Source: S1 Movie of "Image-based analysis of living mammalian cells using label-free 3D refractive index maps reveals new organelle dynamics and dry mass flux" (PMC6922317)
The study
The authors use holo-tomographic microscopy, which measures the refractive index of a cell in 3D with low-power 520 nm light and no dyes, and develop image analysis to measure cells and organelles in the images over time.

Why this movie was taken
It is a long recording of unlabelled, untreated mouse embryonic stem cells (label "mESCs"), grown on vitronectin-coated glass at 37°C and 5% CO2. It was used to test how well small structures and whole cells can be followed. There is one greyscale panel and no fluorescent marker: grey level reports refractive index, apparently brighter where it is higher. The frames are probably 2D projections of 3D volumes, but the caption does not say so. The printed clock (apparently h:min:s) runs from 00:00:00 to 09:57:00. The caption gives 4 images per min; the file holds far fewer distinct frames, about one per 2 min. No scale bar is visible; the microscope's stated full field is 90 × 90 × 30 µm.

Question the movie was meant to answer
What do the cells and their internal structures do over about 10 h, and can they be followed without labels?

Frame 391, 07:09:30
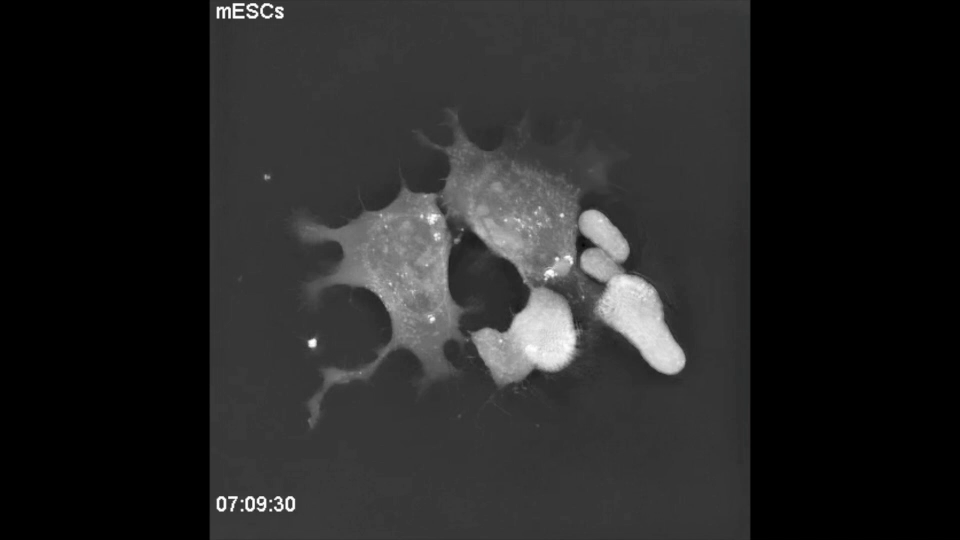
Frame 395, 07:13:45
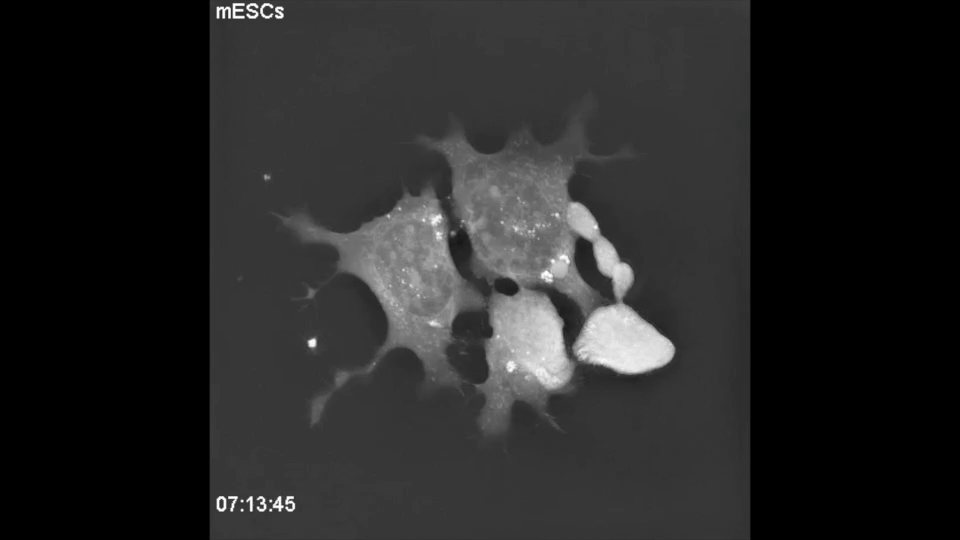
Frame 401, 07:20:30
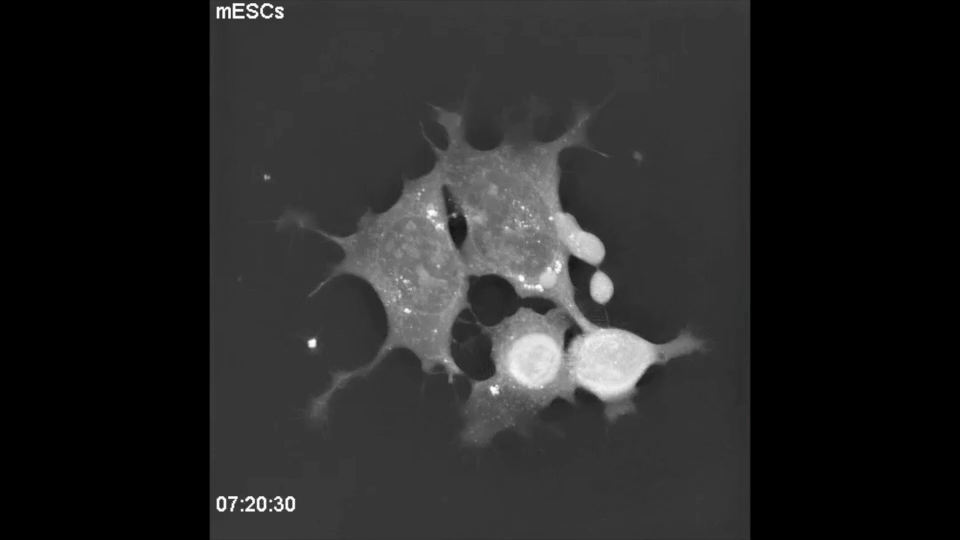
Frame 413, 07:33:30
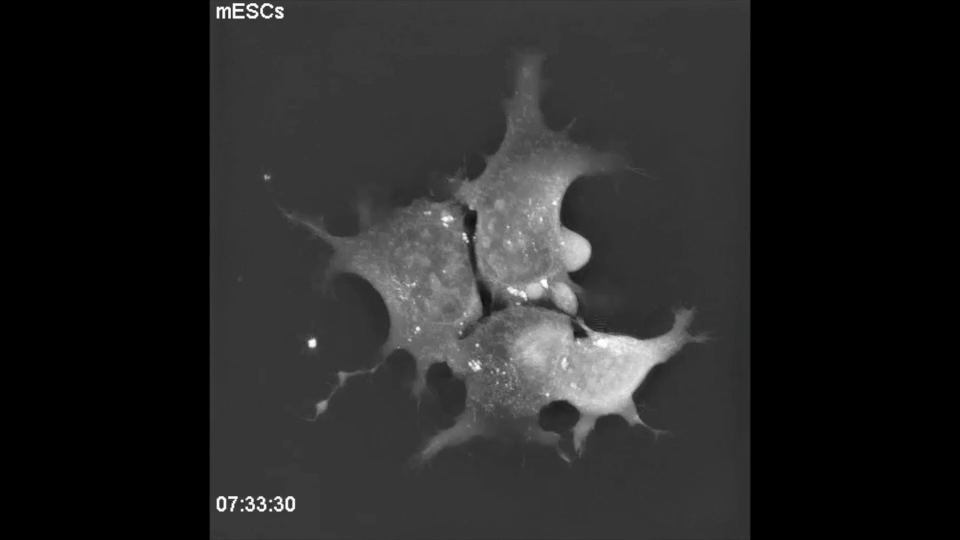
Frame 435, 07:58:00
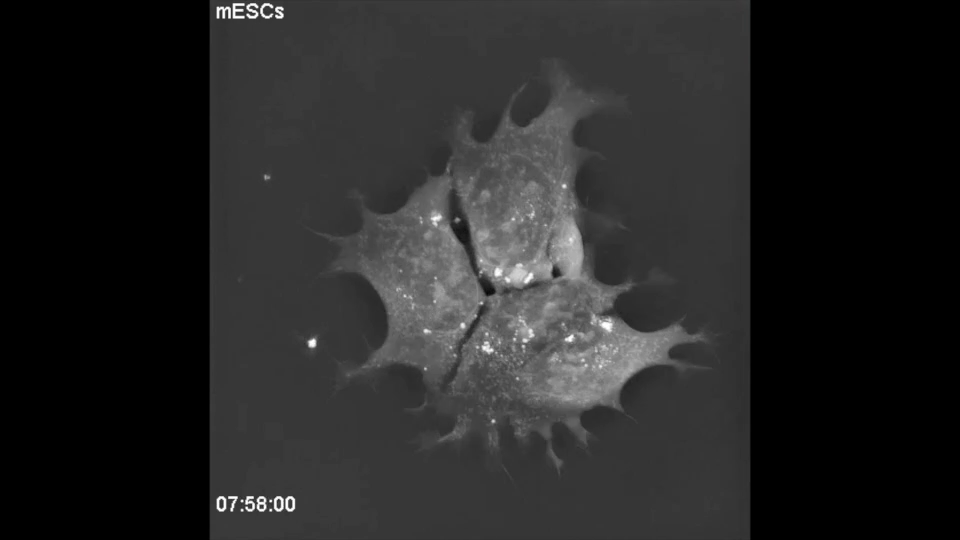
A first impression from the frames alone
A cytoplasmic lobe shed around division stays motile and persists in the island's free edge. Seen: a folded process on a thin neck appears with the tipping cell near 07:08. It pearls into beads by 07:13, two beads merge, and an end bead comes free by 07:22. The remaining lobe rounds on the inner daughter's flank, sprouts a spike by 07:40 and elongates along it by 07:57. A rounded bulge remains there at 08:31, and a dense area persists at this corner to the end, lying on the smooth arc. No nucleus is visible in it. Inference: a division from a tall, poorly attached position pinched off an anucleate cytoplast that kept actomyosin and adhesion for an hour or more, and perhaps joined the tissue edge. Motile cytoplasts are known from other cells, but spontaneous formation at division and retention between neighbours would be notable. A hidden link to a cell could also explain it.

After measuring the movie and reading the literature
Dividing stem cell sheds a persisting cell fragment
In one of four daughter cells in this recording, a lump of cytoplasm with no visible nucleus came away after division, stuck to a neighbouring cell, kept changing shape, and stayed visible as a distinct dense body for about an hour, perhaps until the recording ended two and a half hours later.

This is one event: one of four daughters in this movie. It was not seen in four HeLa daughters in another movie. The decisive tests, a 3D look for a hidden link or nucleus and labels for exchange, cannot be run on a projected, unlabelled movie.

The second cell divides with one daughter low and the other above. At 428 min the upper daughter slides into the imaged volume trailing a folded tail on a thin neck. The tail behaves like a liquid thread: it beads, two beads merge, and the neck breaks. The weakest grey level between lobe and end bead falls from 186 to background within four frames; bead to parent reaches background by frame 400, with a faint thread to about 406. A lobe of about 110-145 µm³, some 8% of the cell, thus loses every visible link to its parent. Its formation was out of view.

The lobe lands on the flank of the older inner daughter. Its index stays near its parent's and well above the host's, and above the host's own free edge in all 29 frames sampled. Edges are themselves brighter than cell centres, so part of the step is ordinary, and after frame 463 the excess is only 14-40%. The lobe then grows a spike, arches over to the lower cells and draws in to the three-cell corner. At frames 439-465 it is an outlined oval beside a dark gap; the outline fades at 470-500 and is faint at 515-543. A profile test for that boundary was inconclusive. No nucleolus is visible in it.

So separation is shown, and a distinct body for about an hour is likely. That it lacks a nucleus, moves by its own motors, never re-fused after touching the lower cells, or joined the tissue edge is untested. The cause is inferred: the mitotic cell was pressed to the inner daughter before slipping, and a similar neck stretched between neighbours in the first division without shedding a body.

Blebbisomes are released in much this way, by retraction and severing of a nanotube, so this is a new setting for a known kind of event. The paper does not report it in the text and figures I opened, including Figs 5, 6 and S8. Its tracking movie labels the lobe, and briefly the falling daughter, as cell 1's lineage, so the Fig 6c traces near 430-450 min probably include misassigned material. The lobe appears too late to explain the reported mitotic mass loss.

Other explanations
1) Fused early with the inner daughter and is now her bulge: 0.15. For: seamless contact at 404-416; notch test inconclusive. Against: density step kept; outline at 439-465.
2) Re-fused later with its parent or the parent's sister as an arm of it: 0.2. For: spike meets their lamella; similar density afterwards. Against: closed oval at 439, notch in the margin at 465-472.
3) Engulfed or overlain by the inner daughter rather than wedged beside her: 0.15 (can be true together with a separate body). It bulges into the free edge at 465, against full engulfment.
4) Late dense corner is only thick tensed edge: 0.45 for frames 470-543, where the excess over ordinary edge is just 14-40%; about 0.1 for 439-465.
5) Hidden nucleus: 0.05; micronucleus not testable.
6) Artefact or debris: under 0.03; neck is sharp and continuous from 390.
7) Apoptotic body: 0.03; parent and sister spread to the end.

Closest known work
Nearest, opened: PMC11906356 (blebbisomes, Nat Cell Biol 2025). Same: no definable nucleus, 5-20 µm, motile, released in one retraction event by severing a membrane nanotube, including from mouse embryonic fibroblasts. Differs: left on the substrate by motile cells, continuous blebbing (not seen here). In the passages read, no release at division and no lodging between neighbours. What is left as new: timing just after division, a neighbouring cell as likely anchor, and retention at a cell corner, in one event.
PMC10875028 (opened; review): fragments pinch off embryo blastomeres and can be reabsorbed by the parent; fusion with a neighbour is discussed; described as unique to preimplantation development and following micronuclei. Differs: embryo; no spiking lobe; no chromosome evidence here.
Abstracts only: PMC12341899 and PMC4552846, experimentally made anucleate cells or fragments move or bleb; PMC13419584, neutrophil cytoplasts; PMC13435825, midbody remnants as large vesicles, whereas this lobe sits away from the link to the sister and is much bigger than I would expect of a remnant (inference).

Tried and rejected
Bright granule tracking as identity tag jumped between granules; not used. Lobe readings at frames 391, 427 and perhaps 457 missed the lobe, and the left-daughter box was off the cell early; not used. Horizontal notch test did not reliably beat its control; counted as inconclusive. Edge-strip profile gave only a small late excess. S2 and S3 opened for repeats: none. Literature searches on shedding at mitosis gave no direct precedent. First script failed on a missing module.

